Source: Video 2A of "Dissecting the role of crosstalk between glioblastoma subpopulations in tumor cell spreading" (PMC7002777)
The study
The authors grow two engineered versions of the human glioblastoma line U87, one overexpressing normal EGF receptor (U87EGFRwt) and one expressing the mutant receptor EGFRvIII (U87EGFRvIII). They measure how the cells move and how far apart they sit, alone, mixed, and with inhibitors of signalling proteins.

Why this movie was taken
It is the untreated control for a companion movie of the same mixture given 100 nM dasatinib, a Src-family inhibitor. U87EGFRwt and U87EGFRvIII cells are mixed 9:1 on laminin-coated 6-well plates. The single panel is a greyscale transmitted-light view; no fluorescent marker is visible in the frames checked, so the two cell types cannot be told apart by colour. A "co-culture" label is printed on the last frame. The legend states snapshots every 20 min for 18 h; no clock is printed, and the file has only about 30 distinct frames, so the exact interval shown is unsure. The scale bar appears to read 100 µm.

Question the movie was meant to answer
How do the shape, movement and spacing of cells in the untreated mixed culture change, if at all, over the recording?

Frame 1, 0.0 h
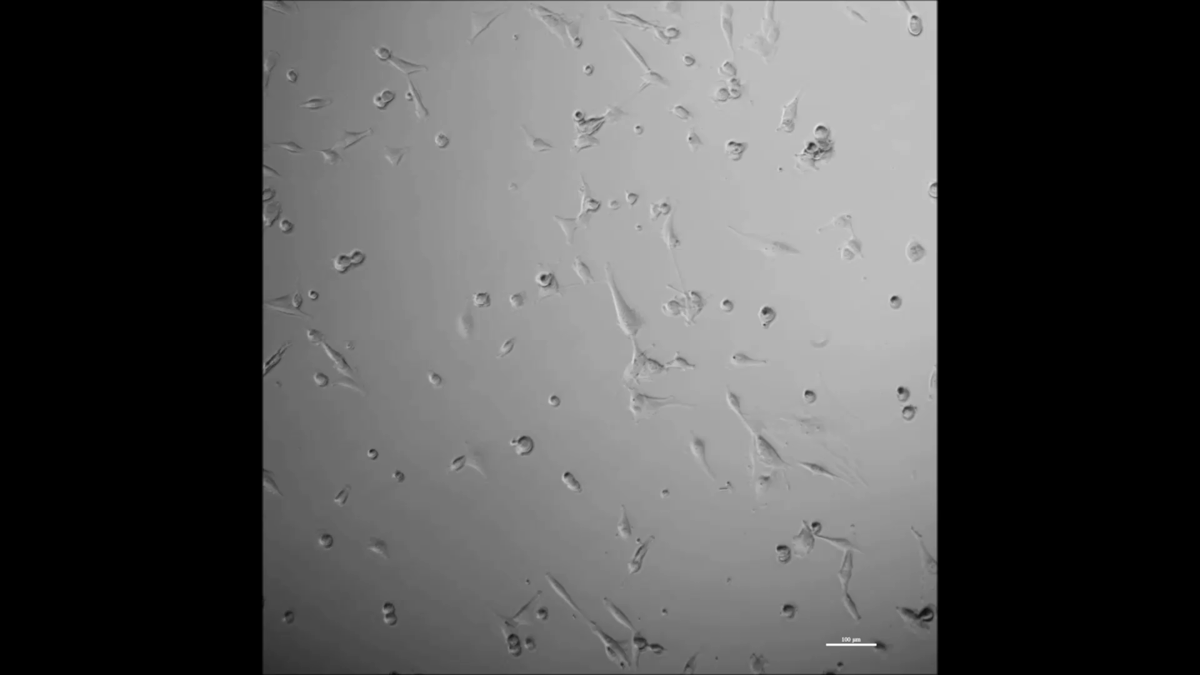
These are human U87 glioblastoma cells on laminin, nine making extra normal EGF receptor for every one carrying EGFRvIII. Without a label, no individual cell can be assigned to either type. Such cells grip laminin through integrins, push out actin-driven protrusions and contract to pull the rear forward. Normal EGFR mostly needs ligand, whereas EGFRvIII, which lacks part of its extracellular domain, signals without it. In other glioma work, EGFRvIII cells also release factors that stimulate neighbours carrying the normal receptor. Src-family kinases link these receptors and integrins to adhesion turnover, hence the companion dasatinib movie; this untreated culture gives the baseline for shape, movement and spacing.

At the start the population is sparse and at mixed stages of attachment. Many cells have spread into spindles or triangles, some with tapering processes that bring their length to roughly 150 µm, so they already have adhesions and a polarised cytoskeleton. Many others are round and compact: probably some not yet spread, but mitotic or dying cells would look similar in one frame. Cells touch in pairs, short chains and small clumps, with wide bare laminin between them. Touching pairs could be recent sisters or cells that met, and only later frames can show who moves.

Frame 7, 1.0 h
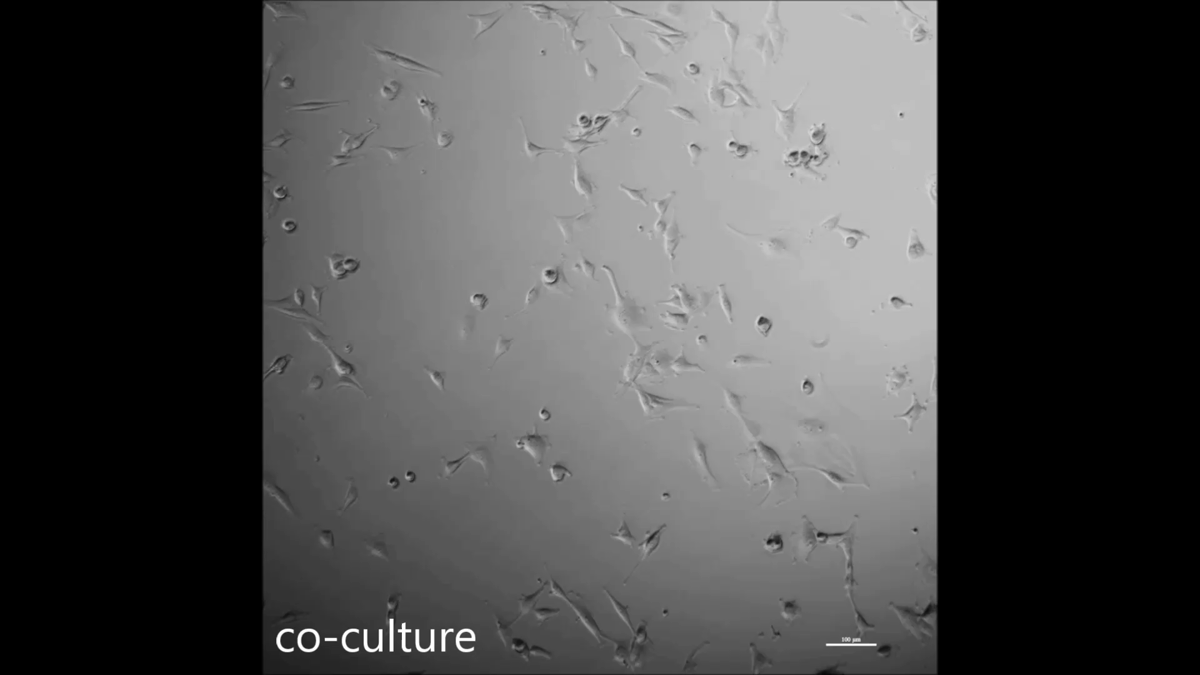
The main change is attachment: many round cells have flattened and polarised on the laminin. Of the dark round pair near the right edge, one is now star-shaped and the other broad with a ragged margin. Several isolated round cells have become small spindles or grown a single process, and a cluster of three has opened into flat cells around a bare gap. This supports the earlier guess that many round cells were unspread rather than dying, although freshly divided cells also flatten. Integrin adhesions, with Src-family signalling driving their turnover and Rac-driven actin, probably power it.

Spread cells mostly reshape near where they were. One spindle has lost the long, thin process that linked it to a clump below, so some contacts break. Other clumps persist and a few cells stay round, so general dispersal is not yet evident. Protrusion rates are uncertain because the true frame interval is unsure.

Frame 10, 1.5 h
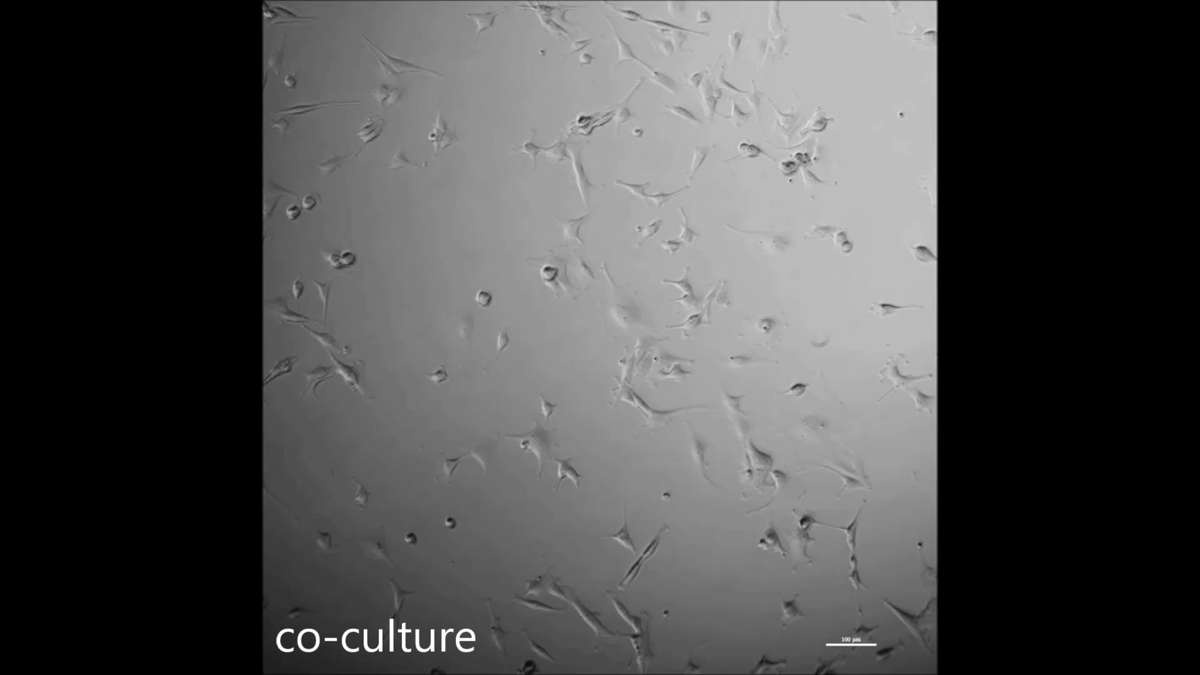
Attachment continues, and polarity is now turning into movement. The compact round cell in the right half has drawn out a short process at each pole. The short-tailed cell above it has become a long spindle, and the ragged-edged cell near the right edge has replaced its fringe with a few discrete arms. Probably, actin protrusion is being confined to a few sites while contractility and adhesion loss pull in the rest of the margin, steps that Src-family kinases influence.

Contacts are also breaking. In the lower-right chain, one cell has lost its process link to the large cell, and its body has shifted roughly 30 µm away, which fits adhesion release and contraction. The three-cell clump above has opened into cells with thin arms. This is local loosening rather than culture-wide dispersal, because other clumps and the round pair on the left persist. Two small round bodies at lower left appear displaced by about 100 µm, too fast for typical crawling, so they are probably loosely attached or drifting.

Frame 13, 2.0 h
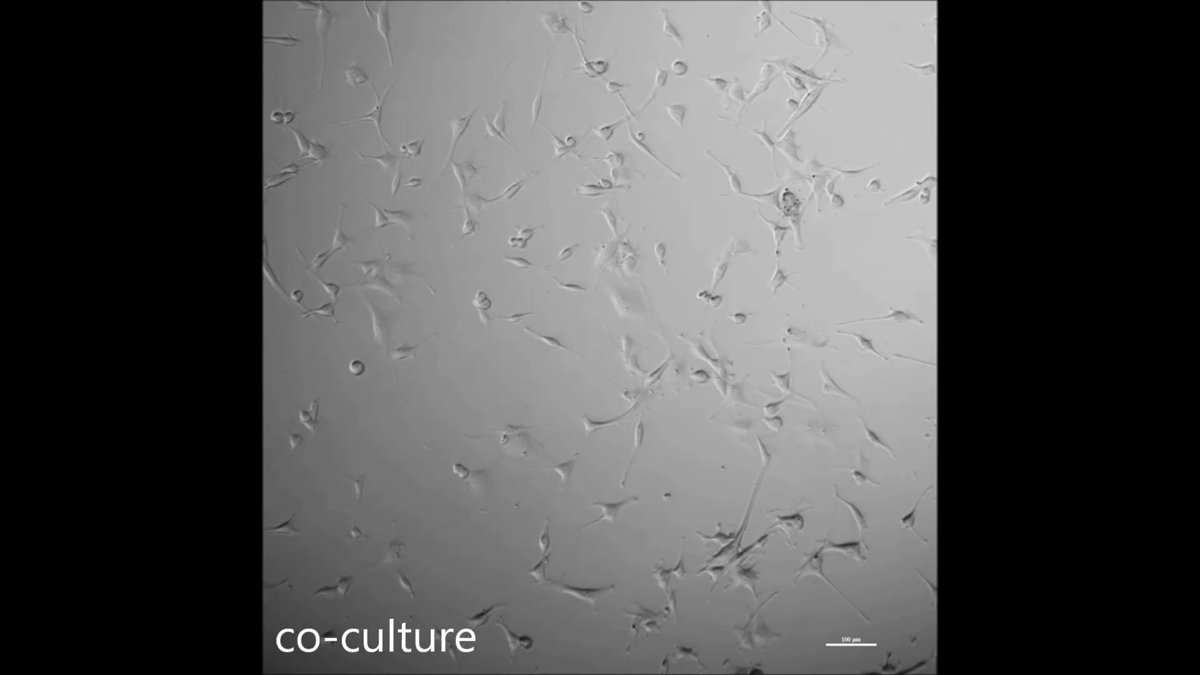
Nothing about the living culture can be read from this half hour, because the picture shown at 2.0 h is out of order. It is the same image that stands at 7.5 h in this file, so its long bipolar spindles, slender-tipped strings and star-shaped groups belong to a later, more fully spread stage of the culture. They are not the product of half an hour of migration.

The last picture in true order, at 1.5 h, still has unspread round cells beside newly polarised ones, so attachment was under way and not complete. Whether those cells went on to polarise, let go of neighbours or divide during this interval is not recorded here, and no speed, spacing or receptor-specific behaviour can be taken from it.

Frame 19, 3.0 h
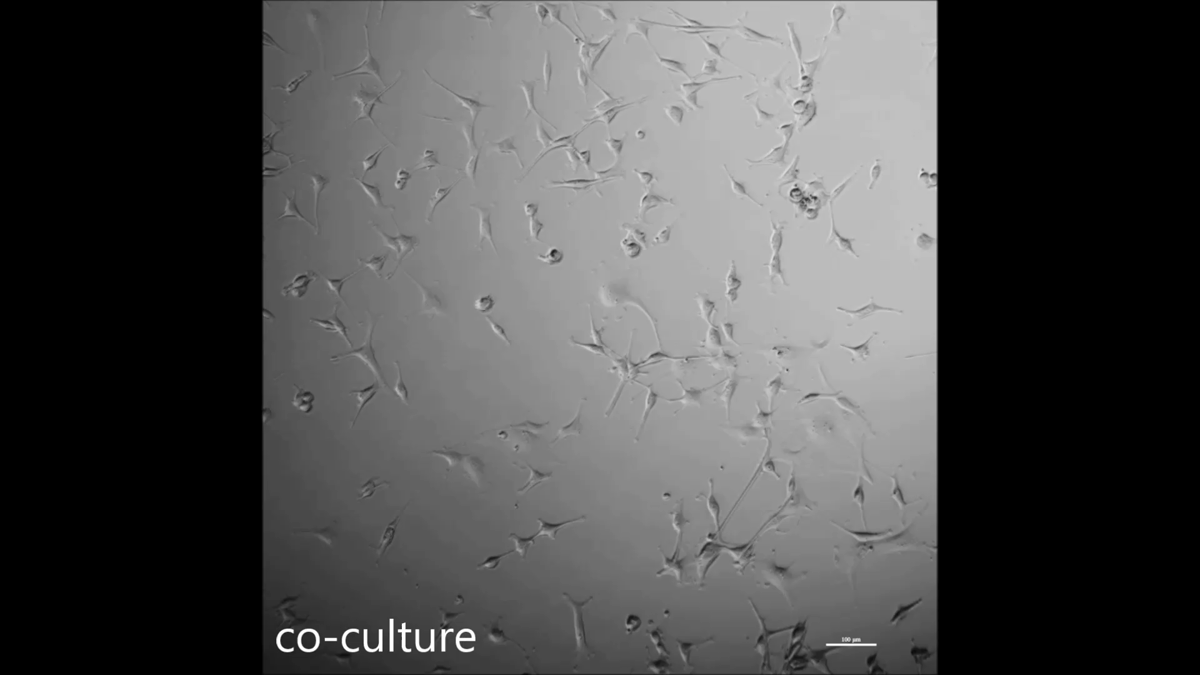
The culture has gone from attaching to being mostly spread and linked. Compared with the last picture in true order, at 1.5 h, far fewer cells are round, and most are spindles, triangles or stars joined by slender processes, so integrin grip and confined actin protrusion have probably polarised most of the late spreaders. Cell-covered area has risen from about 24% to 29% of the field, and it is spread more evenly between regions, so some of the bare laminin has been taken up.

This is the same field: very thin, flat cells near the centre and at lower right, the clump of dark round bodies at upper right and small stuck specks are all still there. In the centre, cells that lay in a flat pile now form a star-shaped hub with radiating arms. At lower right, a group is joined by a straight process roughly 150 µm long. Contractile cells pulling on shared contacts could produce both.

The clump still consists of several round dark bodies, which may be dying or poorly attached cells. Pictures are missing here (one is black), and most cells cannot be paired, so speeds and divisions stay unknown. Strings, groups and isolated spindles coexist without uniform spacing.

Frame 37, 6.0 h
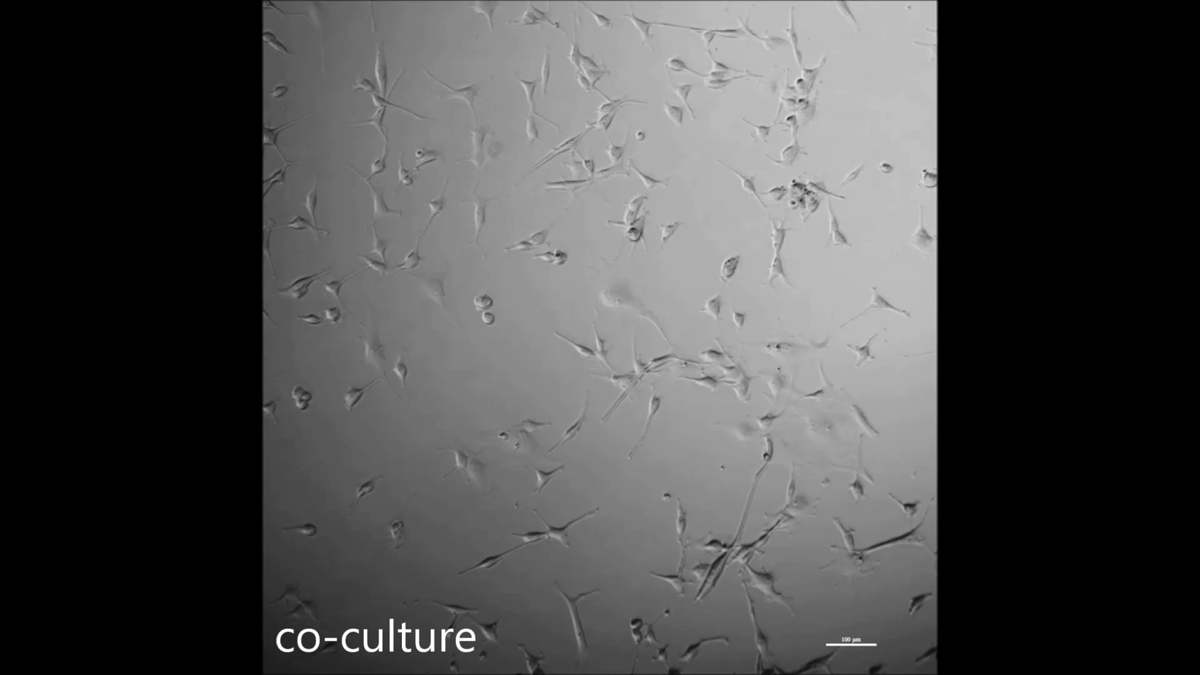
The cells are still exchanging contacts, with tighter bundling in one place and release in another. In the lower-right group, the strands have drawn together into an X-shaped bundle: the long process is thicker and continues past the crossing, with elongated cells lying alongside. Probably actomyosin tension aligns them, while neighbours crawl along the strands.

Elsewhere, the spindle below the central hub has separated from it, leaving a long trailing process. The column of cells above the hub's right end has opened into separate compact cells, which fits adhesion release and retraction. The clump at upper right has turned from distinct round bodies into a granular, dark-flecked mass, as fragmenting dying cells would, and the nearby spindle has sent a process toward it.

One round cell with a spindle beneath it is now a round doublet. Either the spindle rounded up, or it left and the round cell divided.

Overall spacing remains patchy, and the covered area has not grown. One picture is held for almost all of this interval, and the change at its end is no larger than between any neighbouring pair, so the cells did not really pause and probably far less than three hours passed.

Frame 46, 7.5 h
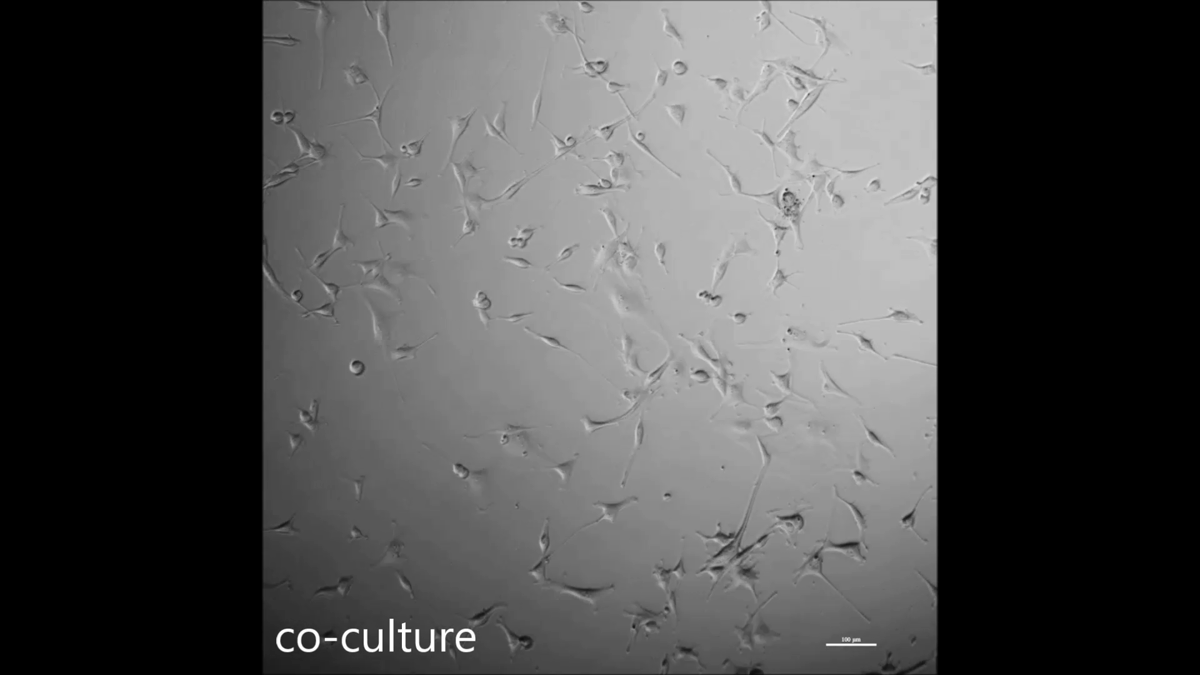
The cells keep breaking and remaking contacts, now with clearer release at shared junctions. The central hub's strand first bunches into a lobed, rounded group and then parts, leaving a round cell and a very thin, flat cell, which had lain beneath the strand, between its two halves. In the lower-right bundle, the long process stays anchored while the thick strand below the crossing gives way to short, spiky cells. The dark spindle near the right edge shortens into a triangle joined to neighbours. Probably actomyosin contraction outpaces adhesion at these sites, then Rac-driven protrusion makes new contacts.

A spread cell above the hub's right end rounds up, then becomes a lobed cluster. This fits mitotic rounding followed by division, though the several lobes could also be blebbing in a dying cell.

The granular clump shrinks into one compact body touched by surrounding processes, consistent with a dying cell's debris; uptake by neighbours is possible but not shown. Spacing remains patchy, without clear net dispersal.

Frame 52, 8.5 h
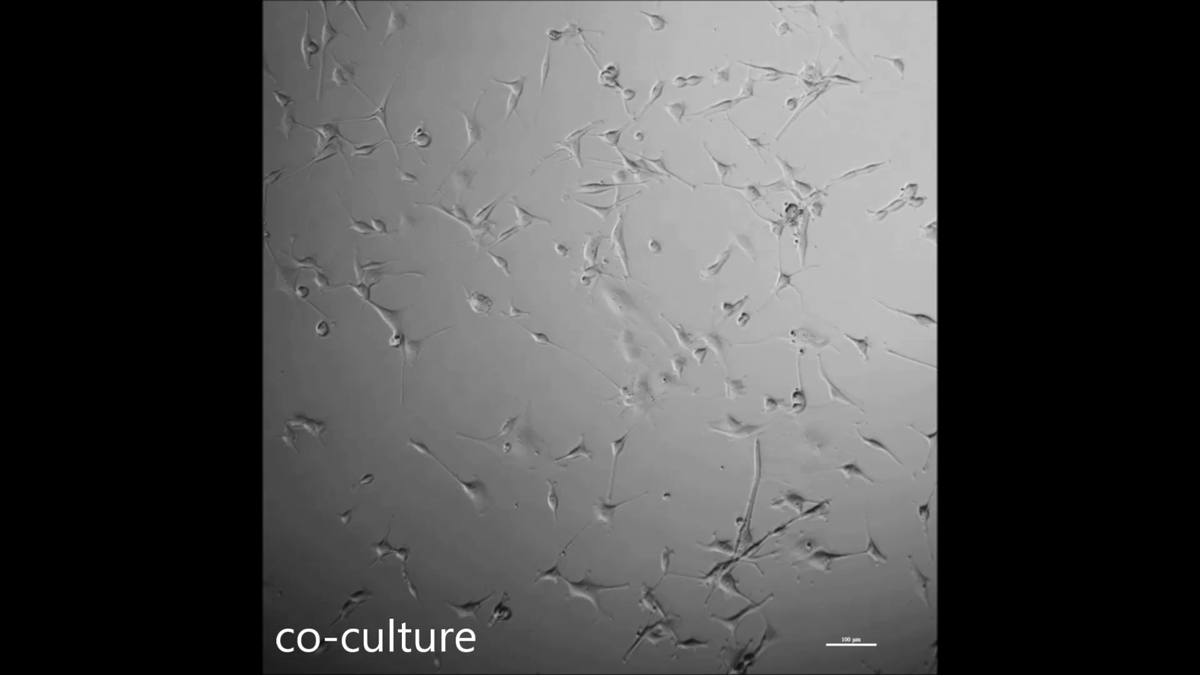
The mixture appears to be adding cells while it keeps redistributing its contacts. In the upper centre, a smooth round cell is replaced by two small bodies joined end to end, which remain paired and lengthen slightly. Above the hub's right end, a second small round cell stays smooth and then becomes a doublet in place, and left of the hub a sphere becomes a lobed cluster. Mitotic rounding and cytokinesis fit these best, although cells meeting or blebbing cannot be excluded. Where the hub parted, the round cell becomes a short row of dark beads and is then gone, with small spread cells nearby. That could be a blebbing death or an untidy division.

The long diagonal string above the central hub thins, then its cells gather into separate star-shaped groups. The hub's curved lower arm also disappears, leaving a broad, ruffled cell. Probably tension and adhesion turnover break these links. Contacts are also rebuilt: the X-shaped bundle's oblique strand straightens and extends, perhaps as cells align along it. Beside it, the joined cells spread and then move apart, keeping only a slender bridge.

The granular body remains ringed by cells, so clearance is not shown. Local release and regrouping still balance, leaving spacing patchy.

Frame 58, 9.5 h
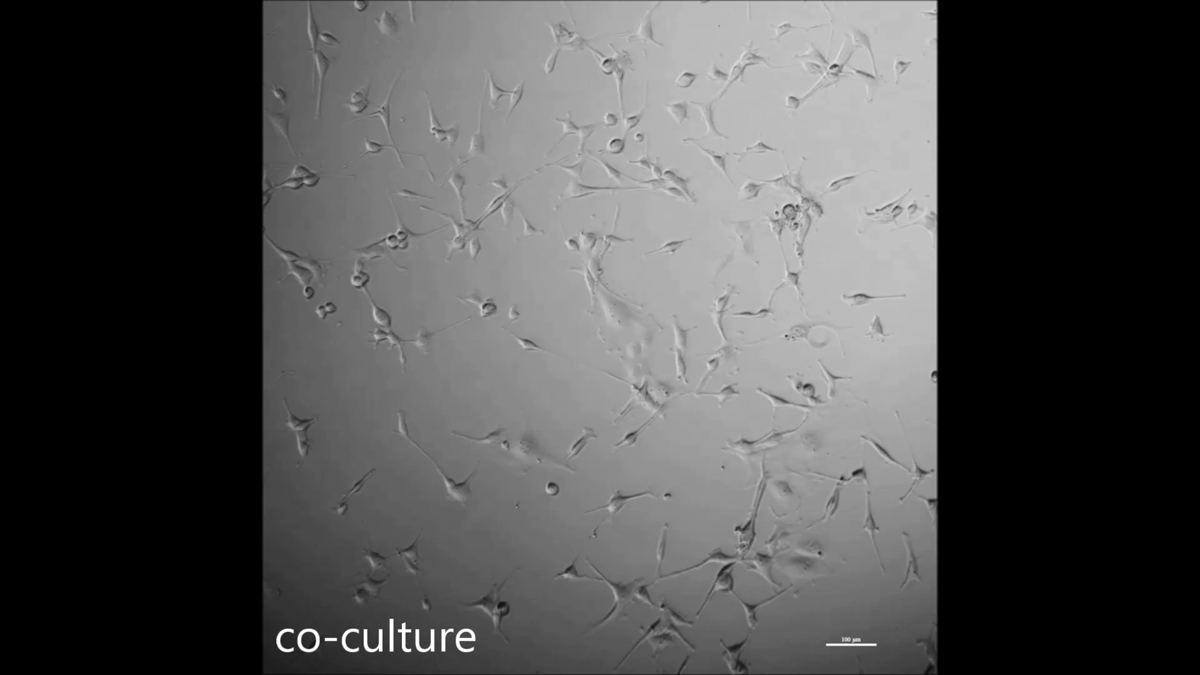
The cells are probably dividing in several places while the bundled group comes apart. Below the central hub, a spindle broadens and then becomes a smooth round cell, as in mitotic rounding. On the left, two flat neighbours round up and are followed by a cluster of three or four small bodies, and a nearby round cell becomes a doublet or triplet. Division fits these best, though blebbing or cells meeting could produce similar lobes. The earlier upper-centre pair now appears as one oval body, which weakens that division call: one cell may have left, or cytokinesis may have failed.

In the lower-right bundle, the oblique strand breaks first, leaving a compact cell on a thin tether, and then spindles and bare laminin. The long process thins, probably through adhesion loss and actomyosin pulling. Meanwhile, cells left of the bundle extend a thicker bridge to it, and the left-central group reaches a strand toward the upper cluster. Release is again matched by relinking, so spacing stays patchy.

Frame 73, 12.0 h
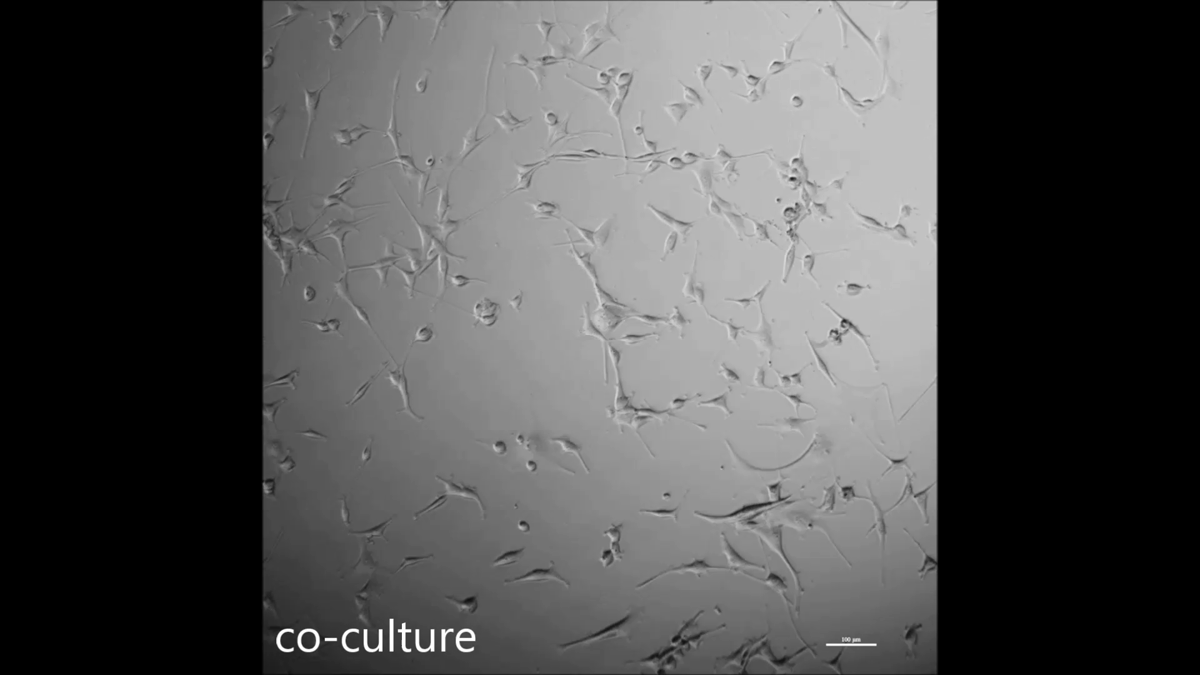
The cells are still dividing while tension and adhesion reorganise their strings. Left of the lower-right bundle, a smooth round cell becomes a dark doublet and then an elongated, lobed pair. Farther left, another round cell is followed by a doublet and then two touching spindles. These are the best division candidates so far, fitting mitotic rounding, cytokinesis and daughter re-spreading. By contrast, one rounded group at left-centre stays compact and becomes many-lobed, which could be blebbing death or clumping.

In the bundle, the thick upright process loses its upper contact, shortens and is replaced by spindles lying across its former direction. Above it, a thin arc becomes prominent as the cells lying there move off. The arc ends beside the granular centre of a very large, thin cell that has sat there since the start, so it is probably that cell's margin drawn in between adhesions; a neighbour's process may form its other end. Meanwhile the hub's halves rejoin as a continuous strand, so their parting was not lasting. Cells above align into a long string, and those on the left form a row, then reopen into a branched network. Spacing remains patchy, without uniform dispersal.

